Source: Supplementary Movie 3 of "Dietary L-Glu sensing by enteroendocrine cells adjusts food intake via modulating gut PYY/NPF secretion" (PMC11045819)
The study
The authors manipulate hormone-secreting enteroendocrine cells of the adult fly midgut and test whether and how these cells respond to nutrients in the diet, and what this does to peptide secretion and food intake.

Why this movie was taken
It is one of the diet conditions in the calcium imaging; a companion movie shows flies raised on cornmeal food. Flies aged 3 days after eclosion were fed 1% L-glutamate (L-Glu) for 48 h; only mated females were used. The gut was then dissected, embedded in gelatin-based imaging gel and filmed live. The driver tap1.3-B-Gal4 expresses the calcium sensor GCaMP6f (green, brighter when cytosolic calcium rises) in a subset of midgut enteroendocrine cells. Single panel, one confocal layer, acquired every second for about 10 min at 25 °C according to the methods; the file may hold fewer distinct frames. The printed clock runs from 0 to 09:56.778 (min:s). Scale bar 20 µm.

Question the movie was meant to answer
How does cytosolic calcium behave over time in individual enteroendocrine cells of flies fed L-glutamate?

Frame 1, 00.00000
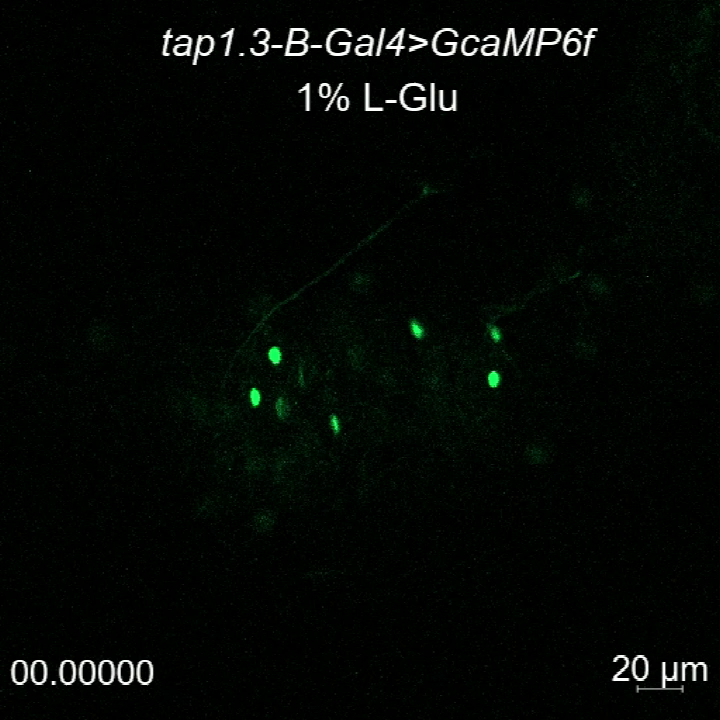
The adult fly midgut is a one-cell-thick epithelium in which enteroendocrine cells sit scattered among absorptive enterocytes. In general, these cells sense gut contents and release peptide hormones from dense-core vesicles, mostly basally toward muscle, nerves and circulating haemolymph. A rise in cytosolic calcium, entering through membrane channels or released from internal stores, is a main trigger for that release, so GCaMP6f reports a step close to secretion without measuring secretion itself. Here the glutamate was given beforehand, for 48 h, so the movie probes the activity this diet leaves behind in a dissected gut rather than the response to a fresh stimulus.

At the start, the labelled cells are already unequal. About six compact cells, each several micrometres long, give strong GCaMP6f signal, two neighbours within the left-hand group are weak, and others are faint blurs probably lying outside the confocal plane. High calcium could explain the bright cells, but so could more sensor or better focus; one frame cannot separate these, and near-saturated signal could hide further rises. Two thin fibres cross the field. They may be air-supplying tracheal branches, since similar branched, hollow-looking tubes lie over the gut in the companion cornmeal movie; axons are the alternative, and nothing here identifies them. Whether each cell holds steady or oscillates must come from following it over time.

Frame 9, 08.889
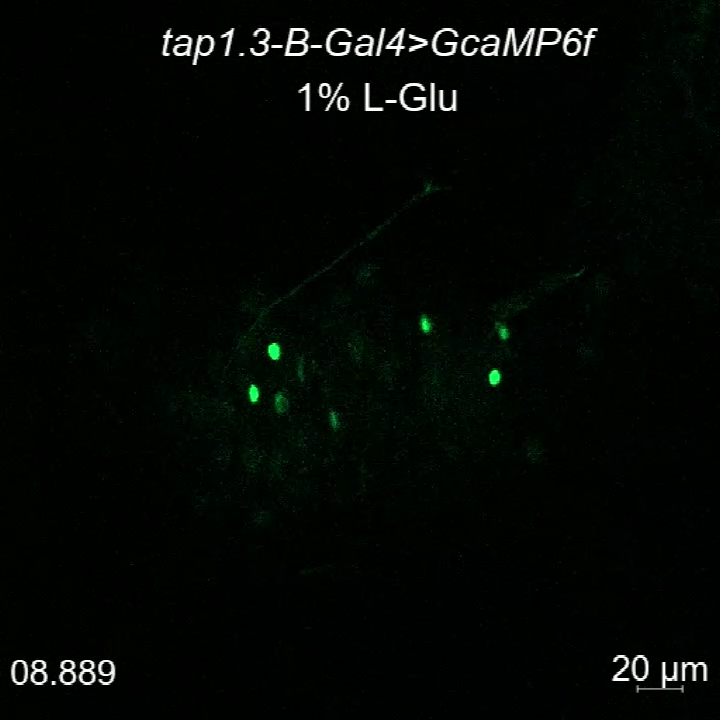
The enteroendocrine cells do not change together over these nine seconds. One cell at the lower edge of the left-hand group loses GCaMP6f signal steadily, from bright to only moderately dim, while the two brightest cells of that group stay strong and its weak neighbour barely changes. If this is calcium, the cell is probably coming down from a raised level as pumps and exchangers clear calcium faster than it enters. GCaMP6f itself generally reports a fall within about a second, so the slow decline would reflect the cell's own calcium handling.

The tissue also deforms: the central cell and the upper right-hand cell shift a few micrometres away from the left-hand group and dim somewhat, while the bright cell below them hardly moves. Visceral muscle contraction or relaxation in the gel could do this, and tilting out of the thin confocal plane could explain their dimming. Focus loss also remains possible for the fading left-hand cell; a later recovery with little movement would favour a calcium oscillation.

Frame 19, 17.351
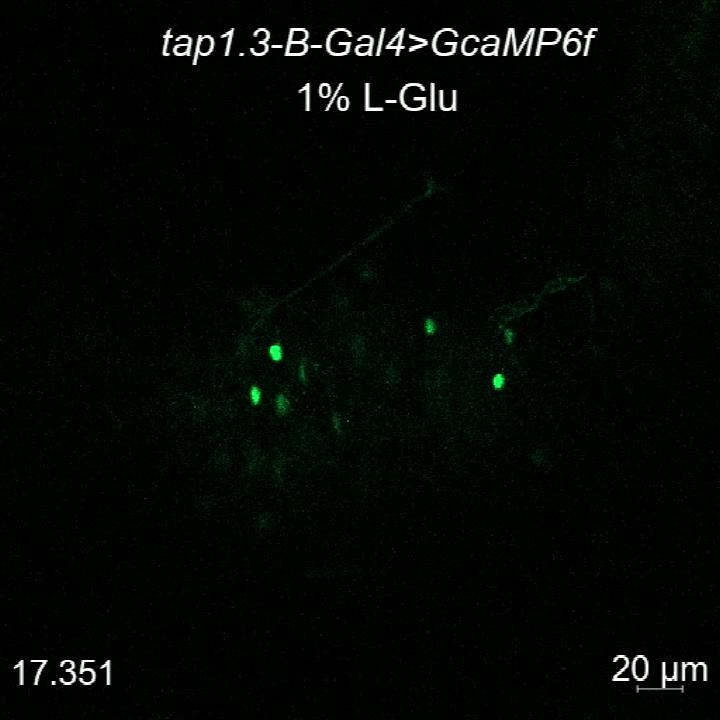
The enteroendocrine cell at the lower edge of the left-hand group continues its decline, and by 17 s its GCaMP6f signal is barely above the surrounding haze. Its two weak neighbours hold roughly steady. A slow fall in this cell's own calcium is therefore plausible: over some 17 s it would be returning toward rest, with no new rise to renew it.

The central and upper right-hand cells dim too, while the brightest cells persist. These two lose roughly a fifth and a third of their signal by 13 s, while the tissue is almost still, and continue to fall as the right-hand side then shifts 2–3 µm. That favours calcium clearance in these cells as well, at slightly different rates. Focus probably adds something after 13 s, because the fibre beside the upper right-hand cell resolves into a finer, apparently branched strand, so the gut is moving relative to the confocal plane, perhaps from residual muscle activity or settling in the gel. Several cells thus seem to be leaving a high-calcium state together, which could mean a shared event before filming began. No cell has shown a clear rise yet.

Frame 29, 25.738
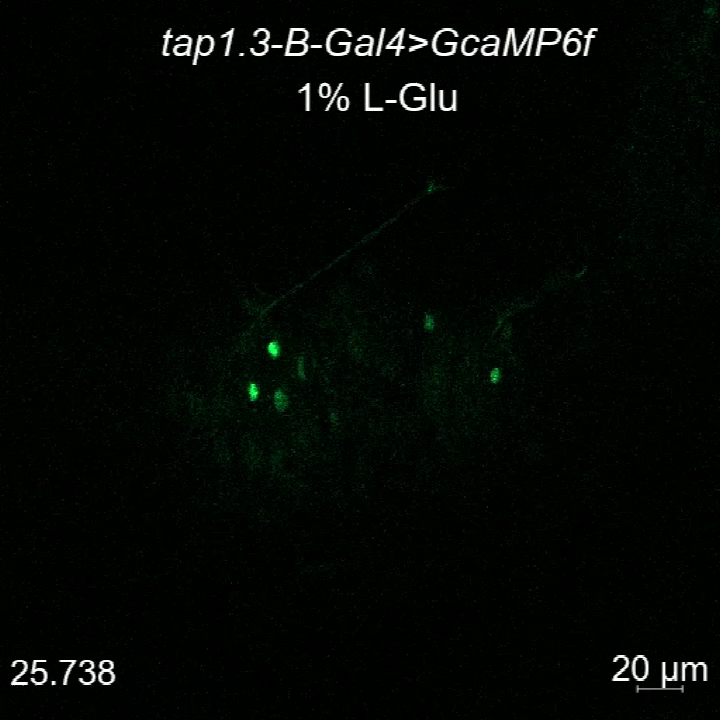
The bright enteroendocrine cell on the lower right, steady until now, loses about half of its GCaMP6f signal, almost all of it after 21.6 s. The upper right-hand cell nearly disappears and the central cell dims in the same step. The tissue moves too: the cells shift by 1–2 µm and the branched fibre beside them blurs. However, that shift returns them to within about 1 µm of where they lay at 9 s, with the branched strand again looking much as it did then, and at that time the lower-right cell was near the display maximum. Position and depth therefore explain little of the loss, and falling calcium, as pumps and exchangers outpace entry, is the better reading for these three cells.

In the left-hand group, the two strongest cells remain bright, though the leftmost one dips at 21.6 s and partly recovers, which may be depth or calcium. The weak cell between them and the fading one holds its signal or gains slightly, too little to call a calcium rise. The fading cell is now almost lost in the haze and shows no recovery. Images refresh only about every 4 s here, so a brief calcium spike could be missed; sustained rises should still show.

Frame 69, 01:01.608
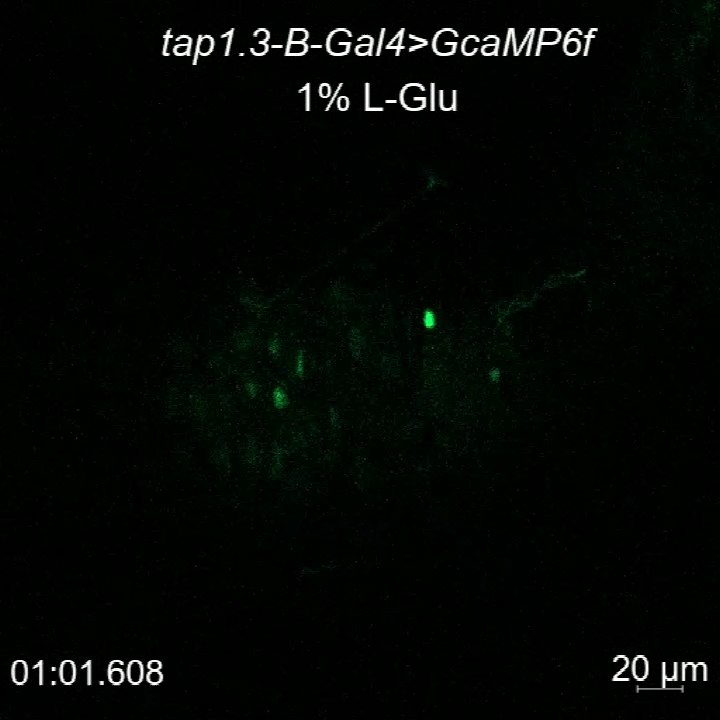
The central enteroendocrine cell undergoes the first clear calcium rise. It stays dim until 55 s, then by 1:01.6 becomes the strongest GCaMP6f signal in the field. The long fibre fades, so the focal plane probably shifted somewhat, but the cell barely moves and the others show no comparable gain, making focus a poor explanation. Channel entry or store release could supply the calcium; the movie cannot tell which. Because this cell began bright and faded over the first half minute, this is probably its second high-calcium episode.

The two strong left-hand cells fall mostly between 26 and 38 s, then drift lower, while the two weak cells beside them hold or gain slightly. That contrast favours calcium clearance in those cells. The lower-right cell completes its own fall by 43 s. All six cells that began bright have therefore come down within about 45 s, each at its own rate, and only one has risen again.

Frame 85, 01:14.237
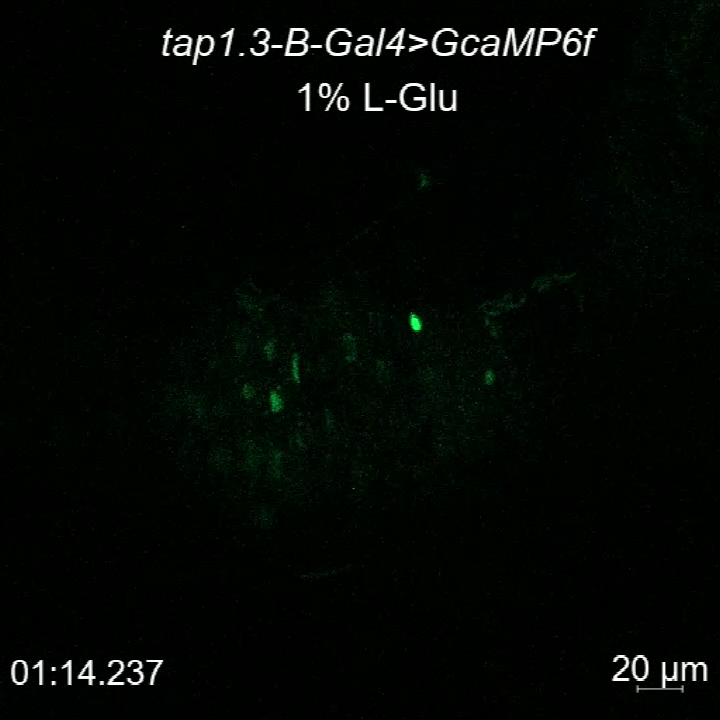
The central enteroendocrine cell holds its calcium high rather than producing a brief spike. Its GCaMP6f signal stays near the display maximum in every image from 1:01.6 to 1:14.2, so calcium entry or store release is probably keeping pace with clearance for at least 12 s. In other endocrine cells, prolonged elevation favours dense-core vesicle release, but no secretion is visible here, and near-saturation could hide smaller oscillations on this plateau.

None of the neighbours joins in. The lower-right cell and most of the left-hand group stay at their reduced levels, so this rise has not visibly spread to them. The narrow left-hand cell looks slightly stronger at the end, but only as the tissue moves: after 1:10 the central cell shifts about 5 µm toward the left-hand group, which moves much less, and the long fibre fades. Muscle contraction or settling in the gel could cause this uneven deformation. The central cell stays bright throughout, which strengthens the case for a real calcium rise over focus.

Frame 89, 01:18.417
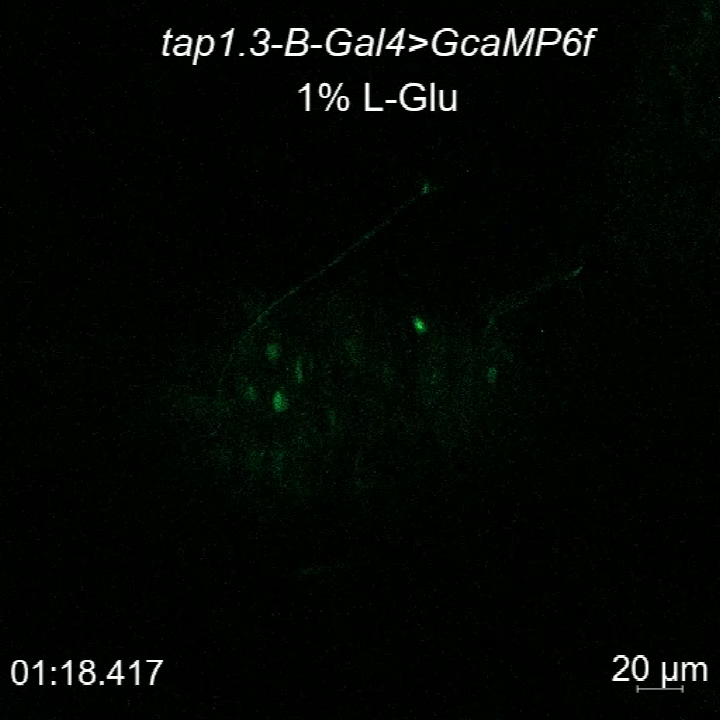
The central enteroendocrine cell drops off its high GCaMP6f plateau within a single 4 s image step, though it remains among the brightest cells. If calcium is falling, entry or store release has slackened and pumps are now clearing it, ending a plateau that lasted at least 12 s.

The tissue moves through the confocal plane in the same step, however. The long fibre reappears along most of its length, the branched strand beside the right-hand cells thins, and the cells shift together by about 2 µm. The narrow left-hand cell and the lower-right cell also weaken, while the upper left-hand cell looks rounder and slightly stronger, as expected if different depths are being sampled. Depth may therefore contribute to the size of this drop, although the cell loses far more of its signal than any neighbour, which favours a real fall. Continued dimming with the fibre still in view would favour calcium clearance.

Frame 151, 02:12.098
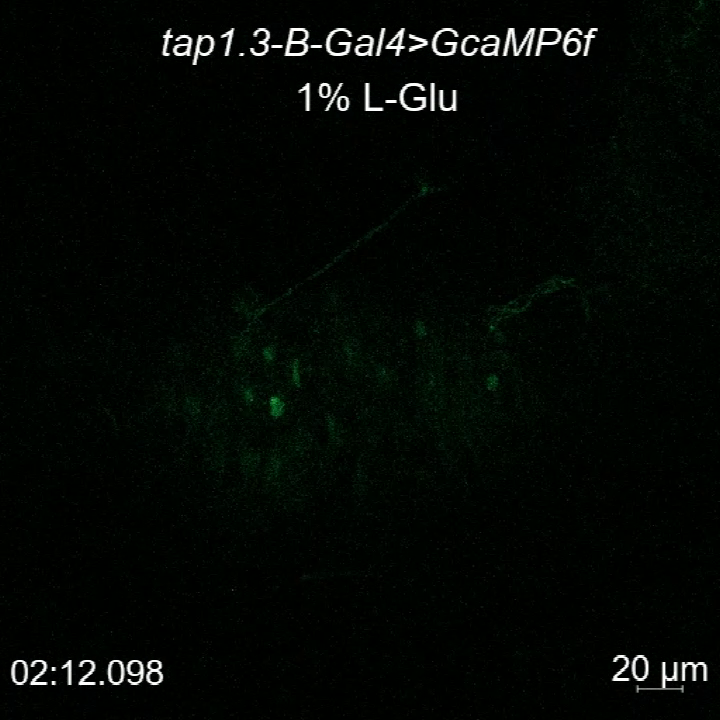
The central enteroendocrine cell finishes its calcium transient, and about 20 s after its plateau ends a second cell fires its own. The central cell is already dim by 1:25–1:29 and stays dim to 2:12 while the long fibre remains in view, so calcium clearance explains its fall better than a focus change.

The upper left-hand cell is still dim at 1:33 and one image later, at 1:38.5, is the strongest GCaMP6f signal in the field. It has lost most of that gain by 1:46.9 and is back near its earlier level by 1:51. It barely moves relative to its neighbours, which show no matching rise, so this is probably real calcium entry or store release, shorter-lived than the central cell's transient.

The large cell below it keeps a moderate, fairly steady signal throughout. Cells a few micrometres apart thus behave differently, which favours triggering within each cell over a wave or shared stimulus, though a local input to one cell cannot be excluded.

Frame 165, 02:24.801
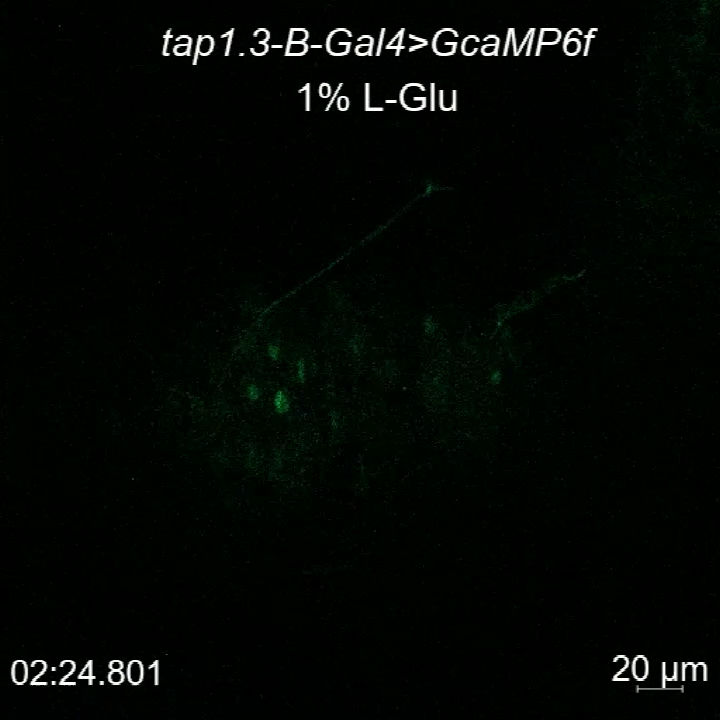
The enteroendocrine cells pass through a quiet interval: none shows a new calcium transient over these 13 s. The upper left-hand cell stays at the low level it reached after its transient, and the central cell remains dim well over a minute after its plateau began, so neither has started another cycle. The large left-hand cell still gives the strongest GCaMP6f signal, nearly unchanged. Its steadiness could mean a maintained calcium level or simply more sensor, and without a resting reference the movie cannot separate these.

The small changes track tissue movement. The cells drift about 2–4 µm, the branched strand narrows, and the narrow left-hand and lower-right cells weaken slightly while the small leftmost cell of the group becomes a little clearer. A slow change in depth explains such mixed shifts better than calcium. The contrast with the earlier large rises suggests that these cells fire intermittently, with long low-signal periods between events.

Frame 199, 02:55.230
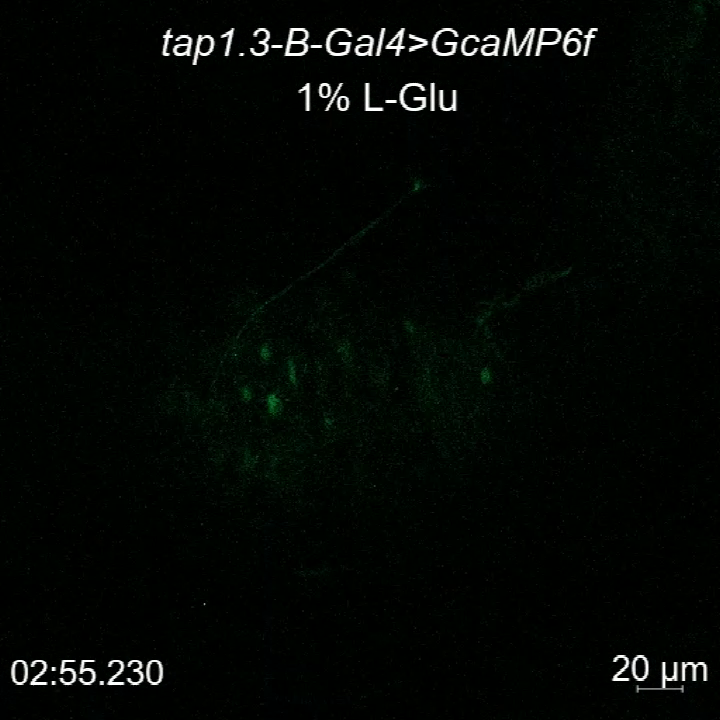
The enteroendocrine cells stay quiet for another 30 s, with no new calcium transient in any of them. The upper left-hand cell and the central cell both remain dim; the central cell has now been low for almost 90 s since its plateau. Neither has refilled, reopened its entry route or received whatever triggers it, and the movie cannot tell which. If they cycle at all, their period is longer than this silence.

The lower-right cell ends slightly stronger and more compact, but its GCaMP6f signal wavers on the way. The final gain comes as the tissue shifts about 3–8 µm, unevenly, toward the left-hand side. The long fibre comes into focus further along its curve past the left-hand group in the same step, and the large left-hand cell becomes more irregular and a little weaker. Visceral muscle or settling in the gel is probably tilting the epithelium through the confocal plane, so I would not count that gain as calcium signalling.

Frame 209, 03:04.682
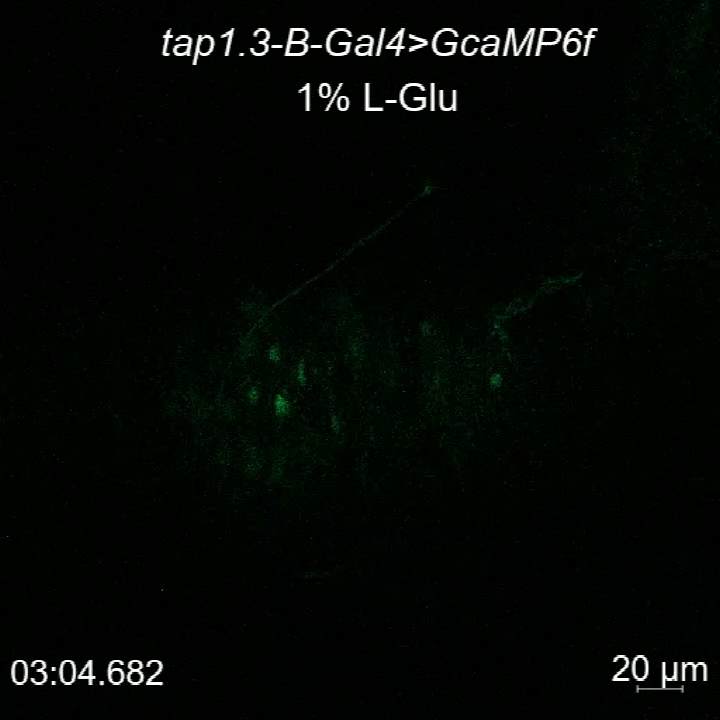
The enteroendocrine cells remain quiet: none starts a new calcium transient in these 9 s. The large left-hand cell keeps the strongest GCaMP6f signal, while the central and upper left-hand cells stay low, about 110 s after the central cell's plateau ended and about 85 s after the upper left-hand cell's peak. Neither has yet shown a repeat after its large transient, so nothing here supports a short, regular rhythm.

The tissue drifts a few micrometres back away from the left-hand group, partly reversing its previous shift. A reversal favours visceral muscle contracting and relaxing over one-way settling in the gel, though no muscle is labelled. The lower-right cell dims by 2:59 and partly recovers by 3:04.7, and the branched strand beside it fades and returns in step. Two separate structures changing together point to passage through the confocal plane, which supports my earlier decision not to count this cell's gain as calcium signalling.

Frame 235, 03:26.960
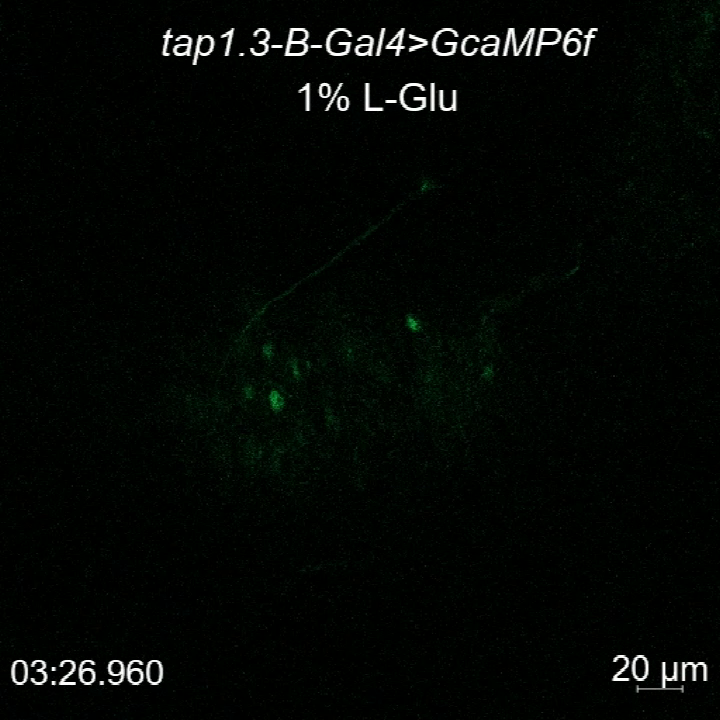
The central enteroendocrine cell fires a second large calcium transient, the first repeat from any one cell after a documented quiet period. It is barely visible at 3:08.9, then one image step later its GCaMP6f signal reaches the display maximum and stays there through 3:21.7. The cell hardly moves during this jump and no neighbour brightens, so focus is a poor explanation. Fast channel entry or store release that reinforces itself probably produces the abrupt onset, with clearance roughly balanced on the plateau.

The two onsets lie a little over two minutes apart, and both plateaus last around 10 s or more, so this cell can recover and repeat a similar event. Two events cannot establish a regular rhythm.

By 3:27 the cell has dimmed, but it also shifts about 5 µm toward the left-hand group as the branched strand fades. Calcium clearance and depth change may both contribute. Movement also accompanied the end of the first plateau; released peptides could stimulate muscle, but tissue also moved in quiet periods, so coincidence remains possible.

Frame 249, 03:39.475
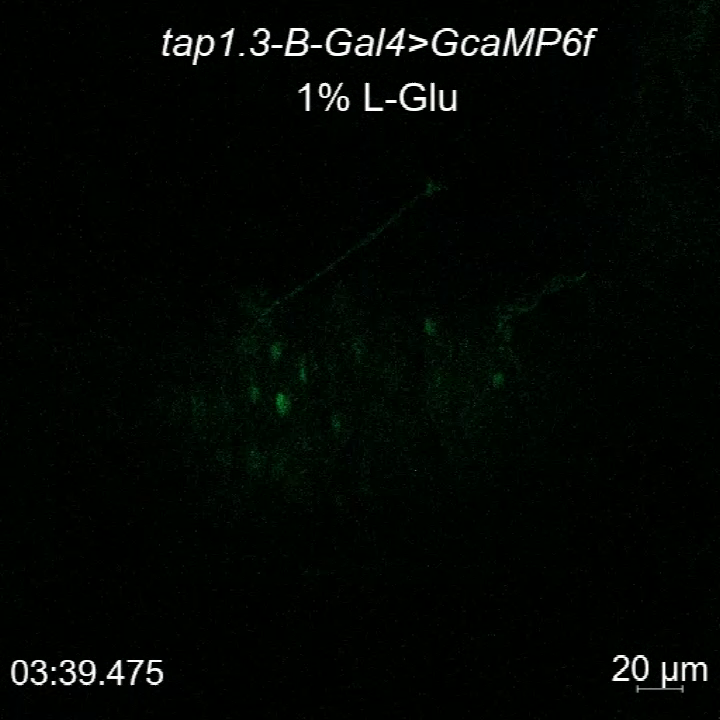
The central enteroendocrine cell completes most of the fall from its second calcium transient. Its GCaMP6f signal drops in each image to 3:35.3, then levels off as a dim spot, still somewhat clearer than just before onset. The tissue meanwhile drifts back to the right, about 7 µm at this cell and less in the left-hand group, and the branched strand returns. If the earlier leftward shift had caused the dimming, this reversal should have restored some signal. It did not, so pumps and exchangers clearing calcium are now the better explanation. A fast onset, a plateau and a decline over roughly 10–20 s mark both documented events, suggesting one cellular mechanism, though slight residual calcium and altered depth cannot be separated.

No other cell starts a transient. The large left-hand cell stays moderately bright, while small gains in the lower-right cell and the faint cell below the left-hand group accompany movement. The second event, like the first, has therefore not visibly recruited neighbours.

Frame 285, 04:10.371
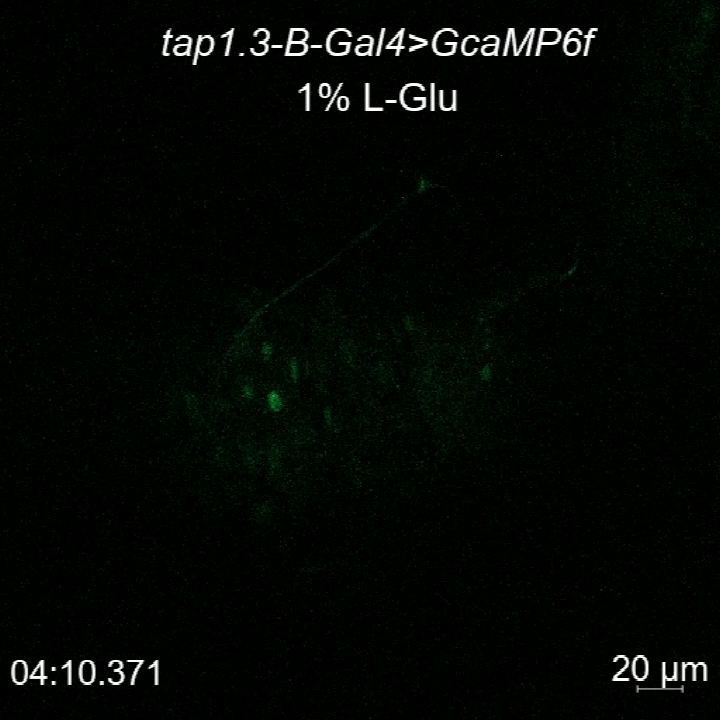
The enteroendocrine cells return to a quiet state, with no new calcium transient for 31 s. The central cell loses some of the signal left after its second event by 3:48, then wavers and ends as a faint blur. The last of its calcium may be clearing, but it shifts about 9 µm toward the left-hand group after 3:56 as the branched strand fades, so depth probably contributes to the final loss.

The upper left-hand cell has now gone about 150 s since its peak without a visible repeat, longer than the central cell's interval of just over two minutes. The two therefore do not share one common interval, and a single event from one of them may be isolated. The large left-hand cell remains the strongest, without a clear rise or fall.

This sizeable deformation comes with no calcium event beside it. That weakens my suggestion that peptides released during transients drive the movement; muscle activity independent of these transients is at least as likely.

